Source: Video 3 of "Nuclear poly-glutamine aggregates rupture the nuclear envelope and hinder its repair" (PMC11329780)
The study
The authors express fragments of huntingtin (exon 1) with a long or short polyglutamine stretch in cultured cells, and use live imaging and expansion microscopy to test how polyglutamine aggregates affect the nuclear envelope. Polyglutamine expansion of huntingtin causes Huntington's disease.

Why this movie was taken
It uses a reporter of nuclear envelope integrity that also gives position. A human U2OS cell expresses polyQ74-NLS (green), an expanded fragment targeted to the nucleus, where it forms aggregates, and mCherry-cGAS (magenta), a DNA-binding protein that can bind nuclear DNA where the envelope is open. The two panels show the same cell and both channels, with different contrast for mCherry-cGAS: brighter on the left, dimmer on the right. Widefield epifluorescence, one frame every 5 min; the printed clock (h:min) runs from 00:00 to 02:45. Scale bar 10 µm. The authors add an arrowhead to mark an event.

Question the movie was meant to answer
Does the distribution of mCherry-cGAS change over time in a cell with nuclear aggregates, and if so, when and where relative to the aggregates?

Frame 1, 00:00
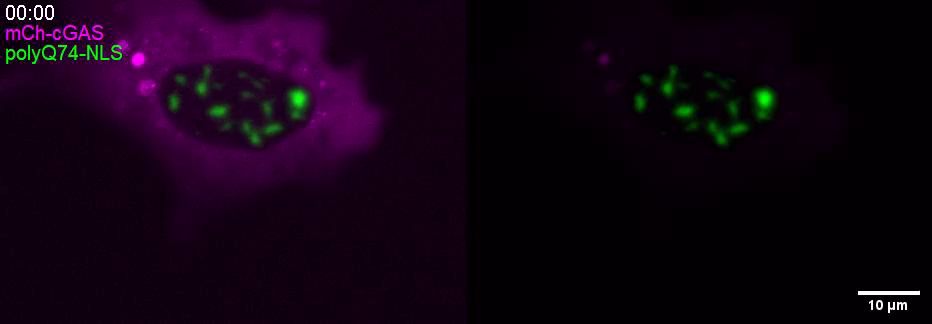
The nuclear envelope of this U2OS cell is working as a closed barrier: mCherry-cGAS fills the cytoplasm and stops at a smooth nuclear border, leaving the nucleus dark, with no bright patch at the rim. An intact envelope consists of two membranes supported by the lamina, and its pores let small molecules diffuse but hold back large proteins without an import signal. The cGAS fusion is probably too large to leak through quickly. Chromatin therefore lies out of its reach, but if the membranes open, cGAS can enter and bind DNA near the gap, marking both the time and the place of the breach.

Inside, polyQ74-NLS has been imported and has already condensed into a dozen or more separate aggregates, with little diffuse signal between them. Several lie near the nuclear edge, including the largest, at one end of the nucleus. In projection, widefield imaging cannot show whether they touch the lamina. The experiment asks whether such aggregates compromise the envelope, and whether any opening occurs beside one.

A few bright cGAS spots sit in the cytoplasm next to the nucleus. They could be cGAS on cytosolic DNA, such as transfected plasmid or micronuclei, or protein in vesicles; they were there before any visible breach.

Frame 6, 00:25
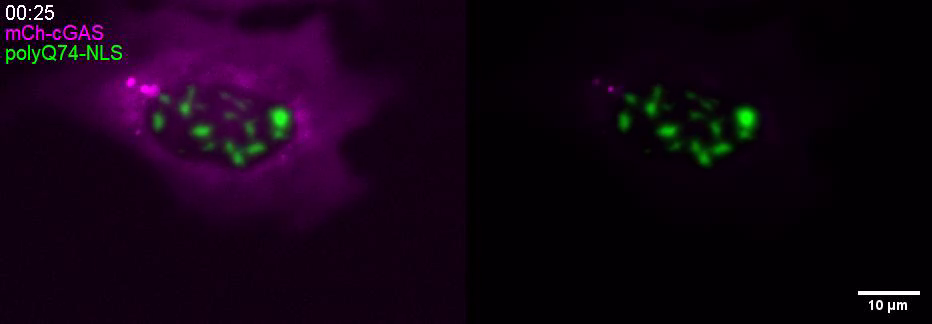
The envelope still holds after 25 min: mCherry-cGAS remains largely excluded from the nucleus, and no new focus has formed on chromatin at the rim, including beside the largest aggregate. The nuclear interior has become clearly hazier over these 25 min, though still well below the cytoplasm. The haze has no local patch and the cytoplasm hugging the nucleus brightens too, so thicker cytoplasm above or below the nucleus explains it better than entry of cGAS.

The bright cGAS bodies have drawn together and now sit against the nuclear end opposite the largest aggregate, close to a small one. They travelled there through the cytoplasm, so their contact with the rim does not signal a breach. Movement fits vesicles or DNA-containing bodies carried along the cytoskeleton, though the frames cannot identify them.

The cell reshapes its margin and the nucleus shifts about 4 µm, yet the polyQ74 aggregates keep the same arrangement. They behave as solid bodies held in place, probably by surrounding chromatin or by attachment near the lamina, rather than as freely diffusing or fusing droplets. They are also still loading: their polyQ74 signal rises by roughly a quarter, most simply because newly made protein is imported and deposited on them.

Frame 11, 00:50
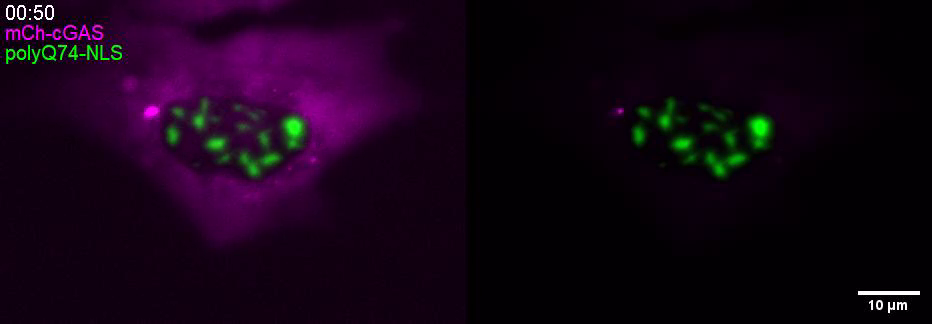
The envelope keeps excluding mCherry-cGAS through 50 min, including beside the largest aggregate. The haze over the nucleus peaked around 00:30 and has since receded, though not fully to its starting level. A reversible, uniform haze supports overlying cytoplasm as its source, because cGAS bound to exposed chromatin should have persisted as a local focus.

A small cGAS spot did appear just outside the rim by the largest aggregate around 00:30, but it lay on the cytoplasmic side and was gone by 00:40, so it was probably a passing vesicle or a similar body. At the opposite end of the nucleus, the brightest older bodies have gathered into one compact body that stays outside the nucleus, while a dimmer one remains a few micrometres away. The gathered ones have clustered or fused, though the resolution cannot say which.

The cell has filled in its notched margin and drawn one side into a point, while the nucleus has moved about 3 µm. The aggregates moved with it in fixed order, so they are still held in place within the nucleus, and their polyQ74 signal keeps climbing, by another tenth or more. Aggregates near the rim, even while still loading, have not yet been enough to open it visibly.

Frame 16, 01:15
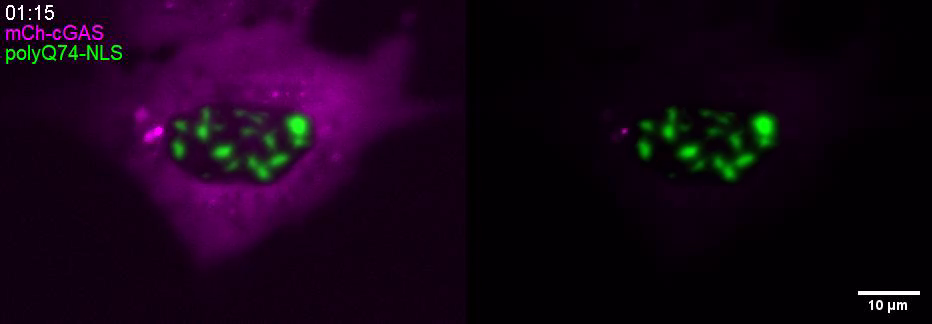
The nuclear envelope remains a working barrier at 75 min: mCherry-cGAS still stops at the nuclear border, and no lasting focus has formed on the chromatin side, even beside the largest aggregate. A faint cGAS spot appeared just outside the rim there at 01:05 but was gone five minutes later. Like the one at 00:30, it fits a passing cytoplasmic body better than cGAS held on exposed DNA.

The compact cGAS body at the opposite end of the nucleus resolved into two at 00:55, closed up, and parted again at 01:10. Its members had therefore clustered rather than fully fused, and they still lie outside the nucleus. A few small puncta also dot the cytoplasm near the nucleus, probably mobile vesicles.

The cell keeps remodelling its edges and extends its pointed side, and the nucleus has begun to pivot, by about 7° over this interval, probably under cytoskeletal pull. The polyQ74 aggregates turn with it and neither merge nor rearrange, while their signal still rises by about a tenth. Any strain they put on the lamina is not measurable here; it has not yet produced a detectable opening.

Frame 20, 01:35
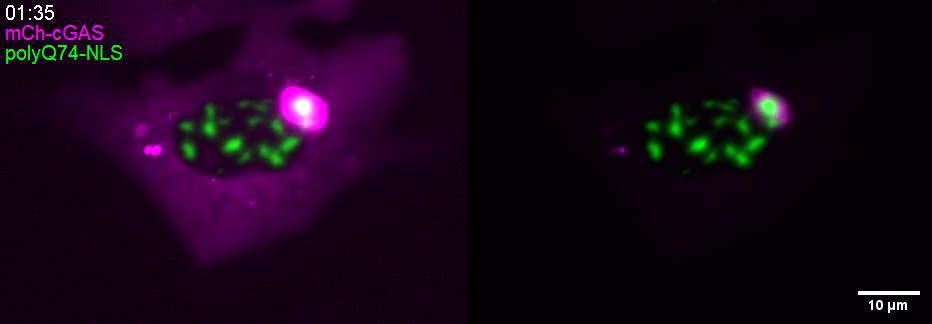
The nuclear envelope has opened beside the largest polyQ74 aggregate. The barrier still looked intact at 01:25. By 01:30 mCherry-cGAS formed a focus about 1 µm inward of the aggregate's centre, within the nuclear outline, and by 01:35 it surrounded the aggregate as an intense patch about 7 µm long. Growth this fast in a fixed place fits cytoplasmic cGAS pouring through a gap and binding chromatin, unlike the earlier passing spots. Because the first focus lies inside the projected rim, the gap may be on the upper or lower face of the nucleus. The rest of the nucleus stays dark, probably because DNA near the entry site captures cGAS before it can spread. The cytoplasm has dimmed, consistent with its cGAS pool being drawn down.

At low contrast the patch reaches a little over 1 µm beyond the former rim, so chromatin may be herniating through the gap, though blur contributes. The aggregate itself is not pushed outward; it keeps its place among the others to within about 0.1 µm.

The nucleus pivoted by nearly 10° during these 20 min, carrying its aggregate-bearing end about 3 µm, so cytoskeletal force on the nucleus is a possible trigger. The site makes local strain or lamina weakening by this aggregate plausible too, but one event cannot prove cause. The older cGAS bodies remain at the opposite end, apparently uninvolved.

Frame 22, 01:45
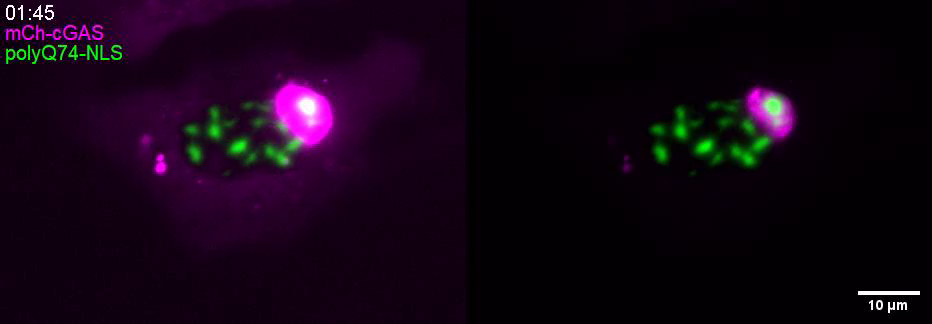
The breached nucleus is still drawing in mCherry-cGAS, and the cytoplasmic pool is running low. The cytoplasm below the nucleus loses about two thirds of its signal in 10 min while a neighbouring cell keeps its signal, so depletion explains this better than bleaching. The gap has therefore probably not been sealed quickly enough to stop entry.

The patch spreads across this end of the nucleus to about 9 µm long at low contrast, overlapping neighbouring aggregates. It advances as a compact zone while the far nucleus stays dark, which fits chromatin near the gap binding cGAS until its sites fill. Further herniation could add to the spread.

At low contrast cGAS forms a shell around the largest polyQ74 aggregate and is weaker at its core. The dense aggregate probably excludes both DNA and cGAS, so the signal reports surrounding chromatin.

Since 01:40 a faint cGAS spot has overlapped another aggregate near the rim, about 4–5 µm from the patch's bright edge. It could be a second small opening or a cytoplasmic body above or below the nucleus; persistence and growth would favour an opening.

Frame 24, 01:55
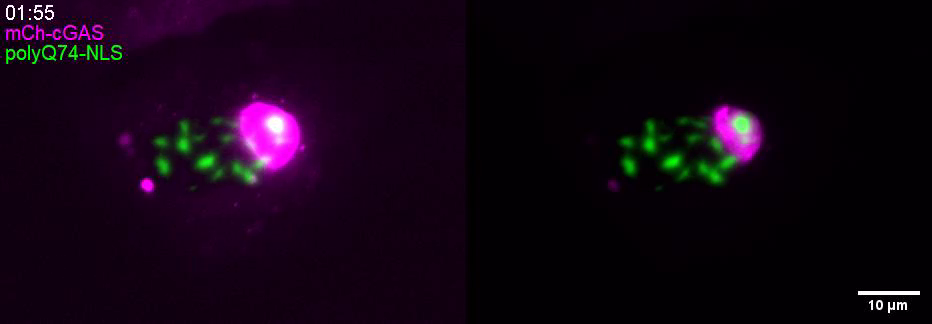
The cell is running out of free mCherry-cGAS, so entry through the breach is slowing. The cytoplasm falls to less than a fifth of its level before the drain while the neighbouring cell stays bright. The patch still gains about a quarter in signal in 10 min, but far less than in the 10 min before, and it keeps a compact front against the dark far nucleus. cGAS therefore seems to be held tightly on chromatin near the gap. With so little left to enter, this slowing cannot show whether the envelope has been repaired.

The faint spot on the nearby rim aggregate brightened until 01:50, then held steady, and it moves with that aggregate. It is still separated from the patch by a darker gap. This favours a nucleus-attached site, possibly a second small opening, over a passing vesicle; its levelling off could reflect sealing or the depleted pool.

After 01:50 the whole nucleus shifts about 6 µm away from the cell's pointed side while the neighbouring cell does not move. The pointed side loses most of its remaining signal in those 5 min, although the cytoplasm elsewhere barely changes, so it has most likely retracted and released or pushed the nucleus. The aggregates keep their arrangement, so they remain held within the breached nucleus. At the opposite end, the paired cGAS bodies have closed up again, still outside it.

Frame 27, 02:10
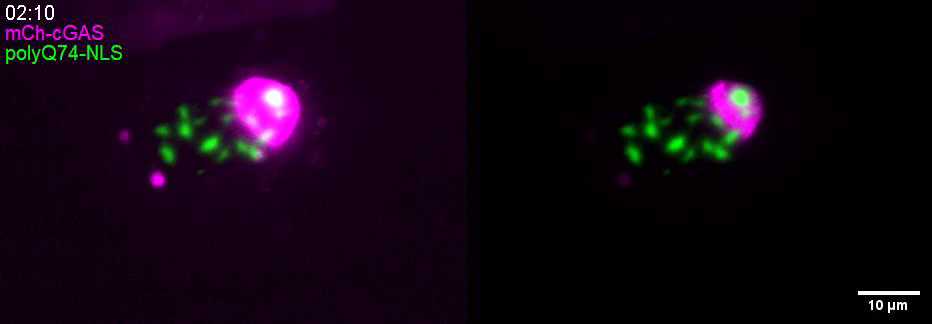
Entry through the breach has slowed but not stopped: mCherry-cGAS stays concentrated on chromatin at the damaged end, and over 15 min the patch gains roughly 15% in signal and creeps about half a micrometre toward the still-dark far nucleus. The cytoplasm meanwhile fades to near background. Free protein would probably have spread through the nucleus by now, so most cGAS is either firmly bound or quickly recaptured. In other work, nuclear cGAS is tethered to chromatin with a salt resistance rivalling that of histones (PMC6927687). The creep could be the last entry, newly made cGAS or slow exchange, and resealing remains untestable.

The nucleus pivots by about 8°, its breached end moving about 4 µm and the far end about 2 µm. The polyQ74 aggregates and patch turn together, so the open nucleus still moves as a coherent body.

The faint spot by the rim aggregate persists with little growth of its own. The cytoplasmic cGAS bodies remain visible although the soluble pool is nearly gone, so much of their cGAS is bound or enclosed. The brighter one has nevertheless lost about a third of its signal since the breach, after holding steady before it, as if part of its cGAS slowly exchanges with the depleted pool; bleaching or a change of focus could contribute.

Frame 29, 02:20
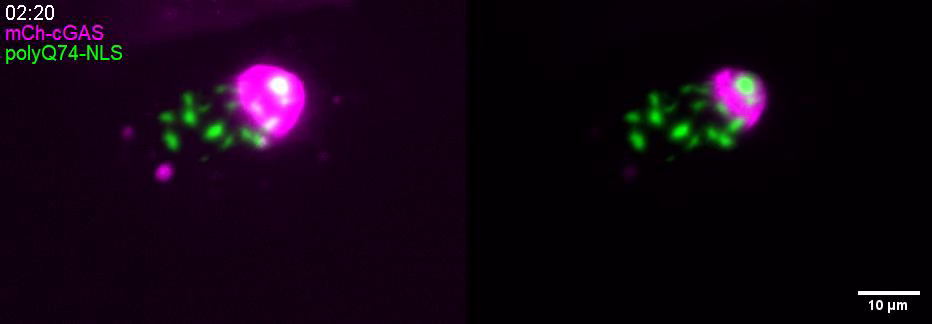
The breached nucleus is holding its captured mCherry-cGAS in place. Over 10 min the patch's front moves no more than about 0.3 µm toward the still-dark far nucleus, near the limit of resolution, and its total signal still rises by about 5%. Uptake has thus slowed to a trickle. With the cytoplasm near background, little cGAS is left to enter. What is inside is probably bound to chromatin near the gap and exchanges too slowly to spread. The nearly unchanged size also gives no sign of much further chromatin herniation, but it cannot show whether the membrane has resealed.

The nucleus drifts about 2 µm, this time with little rotation, and the polyQ74 aggregates, the patch and the spot by the rim aggregate move together. The spot still neither grows nor fades clearly, so a small second opening remains possible but unproven.

The brighter cytoplasmic cGAS body follows the far end of the nucleus yet stays outside it. It looks broader and keeps dimming, now to about half its signal at the breach. Loss of cGAS from the body fits this decline, though a change of focus or partial separation of clustered members could broaden it.

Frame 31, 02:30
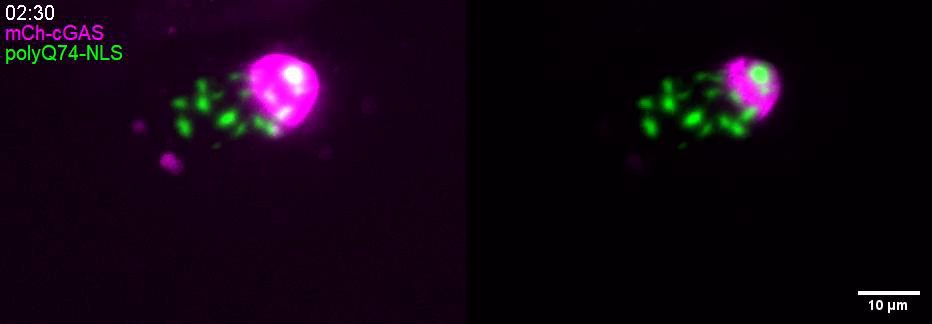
The breached nucleus still holds its mCherry-cGAS at the damaged end. The patch keeps its size and its front against the dark far nucleus, and the ring around the largest polyQ74 aggregate persists. About an hour after entry began, this stability fits slow exchange from chromatin near the gap, though it still says nothing about membrane repair.

The nucleus moves nearly 3 µm with little rotation, carrying the aggregates and the faint rim spot together. Cytoskeletal forces probably still move it as one body. The brighter cytoplasmic cGAS body lags behind during the last 5 min, so it is not rigidly attached to the nucleus. Compact at 02:25, it becomes two-lobed by 02:30, which favours clustered members separating again over a change of focus.

The neighbouring cell's margin fades sharply after 02:25. It may have retracted or lost its own soluble cGAS; so abrupt a drop argues against gradual bleaching, but this cell no longer serves as a steady comparison.

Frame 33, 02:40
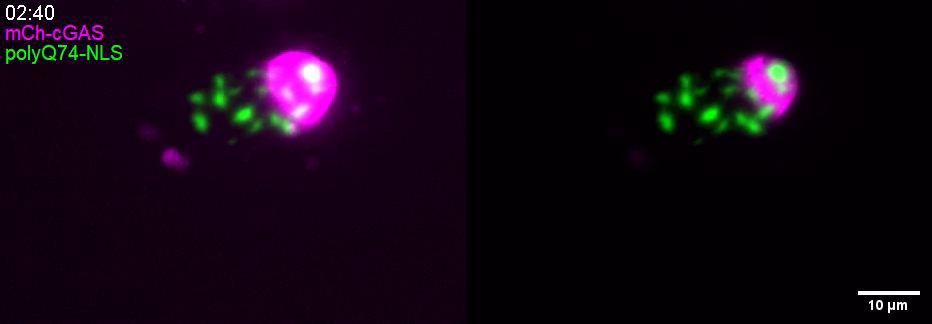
The breached nucleus still keeps its mCherry-cGAS on the damaged end. The patch holds its width and its front against the dark far nucleus, and the ring around the largest polyQ74 aggregate persists, as does the spot on the nearby rim aggregate. More than an hour after the breach, cGAS therefore remains strongly retained on local chromatin; repair is still untestable.

The nucleus travels about 3 µm at a steady pace, breached end leading, with only slight rotation. The aggregates keep their order, so the opening has not visibly compromised the nucleus's ability to move as one body. Cytoskeletal forces probably drive this, either within the cell or as the whole cell migrates; the depleted cytoplasm hides which.

The brighter cytoplasmic cGAS body moves less than 1 µm and falls further behind, confirming that it is not fixed to the nucleus. It looks compact at 02:35 and two-lobed again at 02:40, so a linked pair tumbling between end-on and side-on views explains it as well as the repeated separation I favoured earlier.

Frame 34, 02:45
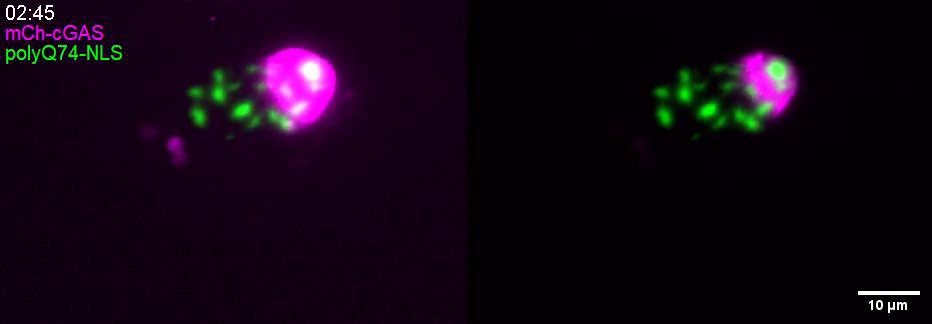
The breached nucleus ends the movie with its mCherry-cGAS still concentrated at the damaged end. The patch and the ring around the largest polyQ74 aggregate are essentially unchanged in this last step, and the far nucleus remains dark 75 min after the first focus. Since 02:10 the patch has gained only about a tenth in signal, so uptake has dwindled as the pool emptied. This supports lasting retention on local chromatin, but leaves membrane repair unresolved.

The nucleus slows, moving less than 1 µm with a slight pivot, and the aggregates keep their order. The two-lobed cytoplasmic cGAS body advances about 1 µm and turns by roughly 40° while its lobes stay together, strengthening the idea of a linked, tumbling pair.

The cGAS distribution thus changed once, decisively: between 01:25 and 01:30, beside the largest aggregate, after 85 min with no lasting focus. That location supports local mechanical stress or lamina weakening by the aggregate, yet many others near the rim caused no clear breach. The faint rim spot now nearly abuts the broadened patch, but it arose about 5 µm away and has kept its place on its aggregate, so it is a distinct cGAS site: possibly a second small opening, or chromatin there that captured cGAS entering through the first.

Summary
The nuclear envelope of this U2OS cell kept cytoplasmic mCherry-cGAS away from chromatin from 00:00 to 01:25, while solid-like polyQ74-NLS aggregates kept fixed relative positions inside, several near the rim, and steadily gained polyQ74 signal. Passing cGAS spots outside the nucleus left no lasting focus. By 01:30 cGAS had accumulated beside the largest aggregate, and by 01:35 it surrounded it: the envelope had opened and cGAS was probably binding the chromatin behind the gap. The cytoplasmic pool dimmed as the patch spread to about 9 µm by 01:45; less than a fifth was left by 01:55, and it was near background by 02:10. Uptake then slowed to a trickle, adding only about a tenth in signal from 02:10 to 02:45. To the end the patch kept a front against the dark far nucleus, as expected if local chromatin captures cGAS and releases it slowly. The breached nucleus moved several micrometres with its aggregates in order, including a 6 µm jump after 01:50 as the cell's pointed side apparently retracted. Resealing cannot be judged, because little free cGAS remained to report it.

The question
Yes, the distribution changes: cGAS shifts from cytoplasmic, with the nucleus excluded (00:00–01:25), to concentrated at one nuclear end. The first focus appears at 01:30, on the inward flank of the largest aggregate near the rim; 01:35 confirms entry, and 01:45–02:45 show spread and retention. A second, small cGAS spot appears at 01:40 on another rim aggregate, at first about 5 µm from the patch's bright edge, and persists; whether it is a second opening is unclear. The movie answers when clearly, to within 5 min, and where clearly at the scale of the projected image. Widefield imaging cannot show whether the aggregate touches the gap, or whether the gap is at the side or on the upper or lower face. Cause is only suggested: this is one cell without a short-polyQ comparison, the nucleus was also pivoting when it opened, spontaneous ruptures occur in other cells, and many rim aggregates had no clear breach beside them.

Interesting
1. cGAS stays at the damaged end for 75 min. Tight chromatin binding is likely (fairly confident; nuclear cGAS resists salt extraction nearly as well as histones, PMC6927687); a physical barrier to spread is possible. Photobleach half the patch, and compare a mutant that cannot bind nucleosomes.

2. The cytoplasmic pool largely drains within about 25 min, and the patch gains a comparable amount, so transfer into the nucleus explains most of the loss. The gap probably stayed open for much of this time (moderately confident). In the companion movies RFP-NLS spills from such nuclei, recovering in one cell and not in another, so either outcome is possible here. Follow BAF or ESCRT-III recruitment and re-import of an NLS reporter to time repair.

3. The aggregates keep their order to within about 0.1 µm through rupture and nuclear movement while their signal roughly doubles over the movie, and the largest carries a cGAS shell with a weaker core. They may be solid, still loading, anchored and DNA-excluding, with chromatin packed around them (arrangement and brightening clear; anchoring and shell structure tentative, given widefield blur). Bright huntingtin exon 1 assemblies in other cells are about 10% mobile (PMC5971205). Photobleach aggregates to test solidity, and use expansion microscopy of DNA, lamins and cGAS around them.

